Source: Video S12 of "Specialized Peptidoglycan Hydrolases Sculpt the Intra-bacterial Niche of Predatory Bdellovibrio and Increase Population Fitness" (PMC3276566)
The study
Bdellovibrio bacteriovorus HD100 is a small bacterium that enters the periplasm of other Gram-negative bacteria and grows there. The authors delete two dacB-like genes, bd0816 and bd3459, predicted to encode enzymes that cut peptidoglycan, and test what these genes do in predation.

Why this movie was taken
It is one of a set following single E. coli K-12 MG1655 prey cells that have two Bdellovibrio attached outside, comparing wild type and mutants. Here the predators are the double deletion mutant (Δbd0816 Δbd3459). Time-lapse phase contrast, 100× objective, cells on a 1% agarose-Ca/HEPES pad; no fluorescent markers. Predator and prey were mixed about 10 min before mounting. Single panel; the prey cell of interest, with two attached Bdellovibrio, is on the left-hand side. Images were taken 1 min apart and are played at 7 frames per second; many frames in the file are repeats (about 36 of 104 distinct). No clock is printed. Scale bar 2 µm.

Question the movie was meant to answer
When two mutant Bdellovibrio are attached to the same prey cell, what does each one do, and when?

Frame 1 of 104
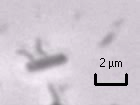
Two *Bdellovibrio* cells are fixed to the outside of one *E. coli* and neither has visibly entered. Each slender, curved predator meets the same long side of the prey by one pole, with the rest of its body projecting outward, about 1 µm apart. The prey is still a straight rod roughly 2.5 µm long and evenly phase-dark, so its peptidoglycan, the cross-linked mesh that holds its shape, still bears load and there is no sign of lysis.

In wild-type predation, known from other work, an attached predator opens a small pore through the outer membrane and wall, squeezes into the periplasm and reseals the hole. Meanwhile the prey rounds into a bdelloplast, where the predator digests the host's contents and grows. DacB-like enzymes are predicted to cut the peptide cross-links between glycan strands, which would loosen the mesh and allow rounding.

These predators lack both Bd0816 and Bd3459, so the movie tests whether entry needs that cutting, whether the prey still rounds, and whether the first invader's wall changes keep a second one out. A rod at this stage is not yet a mutant effect, because entry has not begun visibly; phase contrast also cannot show whether a pore is already being made.

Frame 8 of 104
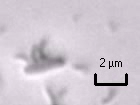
Neither original *Bdellovibrio* has visibly entered over these few minutes, and both still project from the prey's long side. The one nearer the prey's middle has swung its free end while its base stays near the same place, as expected if one pole is anchored to the outer membrane and the rest of the body can pivot. A third slender body, probably another *Bdellovibrio*, has arrived between them and is there in two successive images. Its pole seems to reach the prey, but whether it is truly attached is unclear. Other small cells appear and vanish nearby, so unattached predators are probably still swimming and colliding with prey.

The *E. coli* keeps its rod shape and length, so its wall has not relaxed into a bdelloplast. The darker edge and bright fringe in the latest frame also affect a neighbouring cell, so they reflect focus rather than damage. With no entry yet, the persistent rod still cannot be credited to the missing enzymes.

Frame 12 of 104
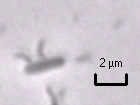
The two original *Bdellovibrio* keep their hold on the *E. coli* while the third body between them is gone within about one imaging step. If it was a predator, its contact was brief and never became firm, though the blurred frame could also have doubled the image of a moving cell. In other work, attachment by *Bdellovibrio* is at first reversible and then progresses to dedicated invasion (PMC8289219). The two that remain, each still held by one pole, are probably past that first step. Nearby, one small cell has disappeared and another has turned, so unattached predators are still moving.

About 1 µm of the predator nearer the prey's middle still projects, so there is no measurable entry. The prey, back in focus, is evenly phase-dark and still a straight rod, with no sign of lost contents or a relaxed wall. Any pore-making at the attachment sites remains too small to see here.

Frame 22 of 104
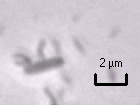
The two original *Bdellovibrio* stay locked to the *E. coli* through about three more imaging steps while free predators come and go around them. One slender body lies end-on to the prey's opposite long side, then is gone a step later. By then another appears to touch the original side near the far pole, and an extra curved outline lies beside the predator at the other end. These newcomers are probably motile *Bdellovibrio* making reversible contacts; the curved outline could be a neighbour or the anchored cell's own body swinging. One frame cannot show whether either has committed.

This turnover makes the steadiness of the original pair more telling: their attachment sites do not shift, so their hold is probably irreversible. The predator near the prey's middle still projects about 1 µm, so entry has not measurably begun. The prey remains an evenly dark, straight rod, without rounding or lysis despite repeated contacts, so collisions alone do not visibly weaken its wall.

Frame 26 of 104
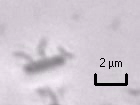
The original pair of *Bdellovibrio* remain anchored and outside the *E. coli* after about one more imaging step, while the looser contacts around them change again. At one end of the prey, the extra curved outline has gone and a single slender predator remains, its base in about the same place. That fits either a visitor leaving or the anchored cell having swung its free end. At the far pole, the newcomer's upright body has been replaced by a short, branched outline. The newcomer may have pivoted, another cell may have joined it, or both may have been exchanged, so its attachment is still not shown to be firm.

The predator near the prey's middle still projects about 1 µm, so neither it nor its partner has measurably entered. The prey keeps its length and rod shape. Its slightly softer outline is focus, and any early cutting of its wall has not yet relaxed that shape.

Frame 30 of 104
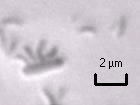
The *E. coli* is now more crowded on the outside, with about four slender bodies standing off the long side that bears the original pair of *Bdellovibrio*. This appeared in one imaging step. The focus shifted too, so some bodies may have come into view rather than just arrived, and none is shown to be firmly attached. The predator near the prey's middle keeps its base and still projects about 1 µm. At the end where its partner sits, two bodies now rise close together, so the partner may have swung upright beside a visitor, or kept its low angle while another landed. The branched outline at the far pole is gone, and a stouter body stands further in, perhaps the same newcomer moved.

The prey remains a straight rod of unchanged length. Its darker far pole could be an overlapping predator or focus, and is not evidence of entry. Crowding on the surface does not yet test whether one invader excludes another, because that question arises only after the first enters.

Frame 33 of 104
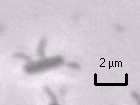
The extra *Bdellovibrio* contacts have cleared within one imaging step, and the two original predators remain fixed to the *E. coli*. This settles one point left open earlier: at the near end the partner most likely kept its low angle, and the upright body beside it was a visitor that has now gone. The stouter body further along has also left its place, while a slender cell now points outward from the prey's far pole. That cell may be the same one, pivoted or moved, or a new arrival; its hold is unproven. So most of the crowding was reversible contact, and it did not dislodge the committed pair.

Neither original predator has shortened, and the one near the middle still projects about 1 µm, so entry has not visibly begun. The dark far pole has evened out, which fits an overlapping cell or focus. The prey remains a rod of unchanged length; its slightly thicker look comes with a focus change and is not evidence of rounding.

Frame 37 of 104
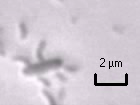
The two original *Bdellovibrio* remain anchored outside the *E. coli* after one more imaging step, with no measurable entry. The predator near the prey's middle looks thinner and more curved in sharper focus, but it still projects about 1 µm, and its base has kept its place on the prey as the whole group shifted slightly. The partner keeps its low angle at the other site.

The slender cell at the far pole has stayed for this step, longer than most visitors. It has tilted slightly, as a cell loosely held by one pole might, but a pale gap leaves firm attachment unproven. Two short bodies have appeared beside the opposite long side and another lies free nearby; they are probably motile predators, and the two beside the prey do not clearly touch it.

The prey is still a straight rod. One end looks paler and the other darker, but a bright area also crosses neighbouring cells, so this uneven contrast is not evidence of leakage or entry.

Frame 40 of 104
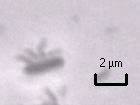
The original pair of *Bdellovibrio* still hold their sites outside the *E. coli* after one more imaging step, while the cells around them have changed again. The slender cell at the far pole and the two short bodies beside the opposite long side are gone, so the far-pole contact probably never became firm. Two slender bodies now accompany the pair on their side: one stands between them, and the other lies at a low angle toward the far pole.

A body between the pair was also noted earlier when focus changed, and this frame is softer too. My earlier reading of rapid arrivals and departures may therefore be overstated: some of these cells could be *Bdellovibrio* resting at another height, visible only at certain focus.

The predator near the prey's middle still projects about 1 µm, so neither original has measurably entered. The prey remains an evenly dark, straight rod, its load-bearing wall not visibly relaxed.

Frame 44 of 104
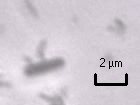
One of the two original *Bdellovibrio*, the partner near the prey's end, may have begun to enter the *E. coli*. Its base is in about the same place, but only about 0.5 µm now projects, roughly half its earlier length, and it stands more upright. In other work, entry takes several minutes as the predator squeezes through a narrow pore, so losing this much in one imaging step would be quick. The anchored cell could instead have tilted out of focus, or a visitor could have replaced it. Continued shortening at the same base would support entry.

The predator near the prey's middle still projects about 1 µm, so if entry has started, the two are not synchronous. The extra bodies between the pair and toward the far pole are gone from view, either departed or out of focus.

The prey remains a straight rod about 2.5 µm long. If the partner is entering, the wall has been breached locally without visible rounding so far.

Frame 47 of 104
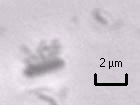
The partner *Bdellovibrio* near the prey's end is probably still being drawn into the *E. coli*. One imaging step later an upright stub of about 0.4 µm stands on its base, a little shorter than the 0.5 µm seen before. A second shortening in a row on one fixed site fits passage through a pore better than a chance tilt, though this frame is softer and the stub is faint.

A longer, faintly broken outline lies just beyond the stub. It points toward the prey surface about 0.4 µm nearer the middle, where an extra body also stood shortly before, so it is probably a visitor and not the partner extended again. A *Bdellovibrio* that had begun to enter would not be expected to come back out.

The predator near the prey's middle keeps its base and about the same length. Another body now stands beside it toward the far pole, with a faint bridge between them; these are probably loosely touching visitors or cells at another height. Free cells nearby have moved again.

The *E. coli* remains a straight rod of unchanged length. If the partner is entering, its local breach has not rounded the prey.

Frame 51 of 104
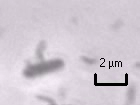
The partner *Bdellovibrio* near the end of the *E. coli* has probably nearly completed entry. One imaging step later, only a faint stub of about 0.2–0.3 µm remains at its base, and the long outline beside it is gone, as expected of a visitor. Shrinking from about 1 to 0.5, then 0.4, then this stub, over about 3 min and all at one site, fits a predator squeezing through its pore. Tilting out of focus is less likely, because the rest of the group is now sharper; detachment would more likely remove the whole body at once.

The predator near the prey's middle, free of its neighbour, still projects about 1 µm, so the two are out of step. The prey is still a rod of unchanged length. If the partner is inside, its passage has not relaxed the wall as a whole, as expected without the DacB-like enzymes, but rounding could still follow.

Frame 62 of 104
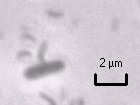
The partner *Bdellovibrio* near the end of the *E. coli* is no longer visible outside: over about three imaging steps its last stub has gone and the prey's outline there is smooth. It has probably completed entry into the periplasm, by about 18 min into the movie, but this is an inference. In between, one or two slender bodies lay at a low angle beside that site, then along the prey's flank toward the other predator's base, before clearing. They were probably visitors, as their position shifted and a pale gap at first separated them from the prey. They hid the site for two images, so the last of the stub was not seen to go in. Two slender cells now lie free nearby, so late detachment is not excluded, though the earlier shortening on one base argues against it.

The predator near the prey's middle keeps its base and still projects about 1 µm, so it has not followed. The prey remains a straight rod about 2.5 µm long. If the partner is inside, the wall let it through without losing its rod-holding strength, consistent with missing DacB-like cutting; no internal predator can be distinguished yet.

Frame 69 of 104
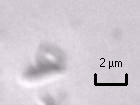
The *E. coli* still shows no rounding, but its remaining visible *Bdellovibrio*, the one near the middle, is now hidden among other cells, so its entry cannot be followed. In the first of two imaging steps, three or four faint slender bodies gathered around it. A short stalk keeps its base, and outlines branch from there to about 1 µm from the prey. They are probably motile predators crossing the anchored one, perhaps including the free cells that have left nearby. The body toward the far pole does not clearly touch the prey.

One step later, a pale loop with a bright centre stands on the same side, between that base and the far pole. Overlapping or bent predators, badly out of focus, could make it; a bulge of prey envelope is possible but less likely. The prey's bright opposite edge and notched outline come with that focus change, which also alters the neighbour below, so they do not show lysis or wall relaxation. Whether the loop persists in focus will decide.

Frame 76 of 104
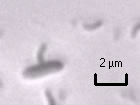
The second *Bdellovibrio*, near the middle of the *E. coli*, is still outside about 22 min into the movie. Once its neighbours clear, it stands on the same base and still projects about 1.1 µm, so it shows no measurable entry. The pale loop is gone one imaging step after it was noted and leaves the prey outline smooth, so it was most likely overlapping, out-of-focus predators and not an envelope bulge.

In this sharper view the partner's site near the prey's end is also bare, so defocus is unlikely to be hiding the partner. That fits completed entry, though detachment is not excluded.

The prey is still a straight rod about 2.4 µm long. If it holds an invader, its wall has kept its rod shape for at least 4 min after entry, as expected without DacB-like cutting. The second predator's delay could mean exclusion or simply slow entry. The darker band along one long side also appeared at this focus before any entry, so it is probably uneven phase contrast and not an internal predator.

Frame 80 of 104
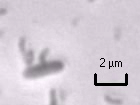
The second *Bdellovibrio*, near the middle of the *E. coli*, may be starting to enter. Over one imaging step, about 23 min into the movie, its projecting length fell from about 1.1 to 0.8 µm while its base kept nearly the same place. A predator drawing its body through a pore would shorten this way. Focus and contrast are about the same in both images, so blur is unlikely to account for the loss, but a tilt out of the plane could still do so. Continued shortening at this base would favour entry, and would mean that the partner's probable invasion had not sealed the prey against a second one.

Two slender bodies have appeared nearer one end of the prey. One seems to touch or nearly touch its surface and the other lies beyond it, so they are probably new motile visitors, without proven attachment. The free predators nearby have also changed places.

The prey remains a straight rod about 2.4 µm long, so its wall still resists rounding.

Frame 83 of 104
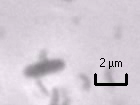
The second *Bdellovibrio* is probably entering the *E. coli*, about 24 min into the movie. Over one more imaging step its projection shrank again, from about 0.8 to 0.6–0.7 µm, on nearly the same base. It now stands more upright, so sideways lean does not explain the loss. Two successive reductions fit a body being drawn through a pore, but its faint, blurred tip leaves tilt out of focus possible. If entry is real, and the partner is already inside, that first invasion did not exclude a second predator; the delay between them would then reflect slow or late entry rather than a sealed prey.

Both visitors near the prey's end have gone, so their contacts were not firm. Another slender cell now reaches the opposite long side by one pole, probably a new visitor with unproven attachment.

The prey remains a rod about 2.4 µm long but has become slightly stouter, about 0.73 µm wide beyond the predator's base against about 0.6 µm in early images at similar focus. Its wall may be giving a little sideways, or the invader may be swelling the periplasm, without any shortening toward a sphere.

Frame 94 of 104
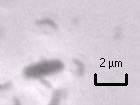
The second *Bdellovibrio* has almost completed entry into the *E. coli*, about 27 min into the movie. Over three imaging steps its exposed body shortened from about 0.6–0.7 µm to 0.4, then 0.3, then a barely raised trace, all on the same base. Counted from its last full-length view, this one-way loss took about 5 min and fits passage through a pore much better than tilt. Detachment is also unlikely, because the free curved cell on that side was already present while the stub remained. In other work type IV pili are essential for entry (PMC3818213), although their retraction motors are not (PMC4237445), so what pulls or pushes the body in is unsettled.

If the partner is inside, as inferred, its invasion did not exclude the second. In other work the two missing enzymes cut wall cross-links, and the resulting rounding marks prey as occupied (PMC4686830); a prey left as a rod would lack that signal.

The prey is still a rod about 2.4 µm long, but its width has reached about 0.77 µm against 0.6 µm at the start. The envelope has therefore yielded modestly without rounding. The slender cell on its opposite side disappeared and then reappeared, so firm attachment remains unproven.

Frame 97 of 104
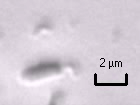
The second *Bdellovibrio* shows no body outside the *E. coli* at about 28 min, so its entry is probably complete or nearly so. The barely raised trace left one imaging step earlier can no longer be made out at its base, but this frame is well out of focus and could hide a stub that small, so only a sharper view can settle the finish time.

The curved cell off the prey's pole, separate before, now seems joined to it by a faint dark bridge. It may have drifted into contact, or the blurred edges may simply merge; attachment is unproven. The slender cell on the opposite side is not visible, either departed or lost in the bright fringe.

The prey keeps its rod length. Its narrower dark core and bright edge are defocus, since the free predator nearby shows the same fringe, and so are not evidence of shrinkage, lysis or internal predators. Its wall still shows no rounding.

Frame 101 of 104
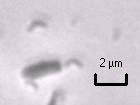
The second *Bdellovibrio* has most likely finished entering the *E. coli*, by about 29 min. With focus partly recovered one imaging step later, free slender cells are resolved again, yet no stub stands at its base or at the partner's site. The second site is now bare in an image sharp enough to show a projecting body, so if the partner also entered, both mutants are inside one prey, the second finishing at least 10 min after the first.

The prey is still a rod about 2.3–2.4 µm long. Two probable entries have therefore not rounded it, as expected if DacB-like cutting normally loosens the mesh. It is nevertheless about 0.1 µm wider than in images with a similar bright edge before either entry, so the slight stoutness has lasted and is not a passing blur. A darker band lies along one side, but uneven contrast prevents assigning it to internal predators.

The curved cell off the pole is separated by a pale gap, so the earlier bridge was probably blur. A slender, curved cell is again visible on the opposite side, near the other pole; it may be the earlier visitor, but firm attachment remains unproven.

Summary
*Bdellovibrio* attaches to prey by one pole, passes through a small pore in the outer membrane and wall, and settles in the periplasm. In wild-type predation the prey usually rounds up around this time. Here two Δbd0816 Δbd3459 predators were anchored to one *E. coli* from the start, while other slender cells, probably motile predators, made short contacts or passed at other focal heights.

For about 12 min neither anchored cell measurably shortened. The partner near the prey's end then shrank on one site to 0.5, 0.4 and 0.2–0.3 µm (about 13–15 min) and was gone by about 18 min. It probably entered, though visitors hid the last step. The predator near the middle still projected about 1.1 µm at 22 min, shortened steadily on a fixed base from about 23 min, and was gone by 28–29 min.

The prey stayed a rod about 2.4 µm long, neither rounding nor lysing, but widened by about a quarter. In the paper's wild-type entry movie (Video S1) a single invader shortened its prey from about 2.4 to 1.8 µm and widened it from 1.0 to 1.35 µm. These times count the 30 distinct one-minute images and exclude roughly 10 min of mixing.

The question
Both mutants probably entered the same prey, one after the other: the partner at about 13–18 min, the middle predator at about 23–28 min. The second entry is well supported by progressive shortening in frames 76, 80, 83, 87, 90 and 94 and a bare site in 101. The first rests on shortening in frames 44, 47 and 51 and a bare site in 62; late detachment is not fully excluded. No predator could be resolved inside the prey. If both entered, the first did not exclude the second, and the rod persisted. Later work credits the two missing enzymes with rounding prey and discouraging second entries (PMC4686830). This movie alone cannot show that effect, because two wild-type predators can also enter one prey in sequence (Video S9); it needs frequencies over many prey.

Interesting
1. The second predator began shortening only after the first had disappeared, although both were anchored from the start. In the wild-type sequential case (Video S9) the second started almost as soon as the first had gone; here at least 4 min passed. The first entry might delay or prime the second, or the timing might be chance, since another mutant pair was reported to enter together (Video S11). Confidence in the order is fairly high, in any interaction low. Compare entry intervals in many doubly attached prey with single-predator entry times, using fluorescent predators.

2. The prey widened from about 0.61 to 0.77 µm at nearly constant length. The rise also appears, more weakly, when only images of similar focus are compared, and an uninvaded cell in Video S1 varied by only about 5% in width through its focus changes. Partial wall loosening by other enzymes, or a periplasm expanded by two invaders, could do this. Confidence in the widening is moderate, in its cause low. Measure width with a fluorescent outer-membrane label and a fluorescent D-amino acid at fixed focus.

3. A slender cell lies against the opposite side at the end, and many contacts did not last. A rod-shaped, already invaded prey might stay attractive to further predators. Confidence is low, since attachment is unproven and focus exaggerates turnover. Compare the attachment and entry rates of labelled late-added predators on rod-shaped invaded, rounded and uninvaded prey.

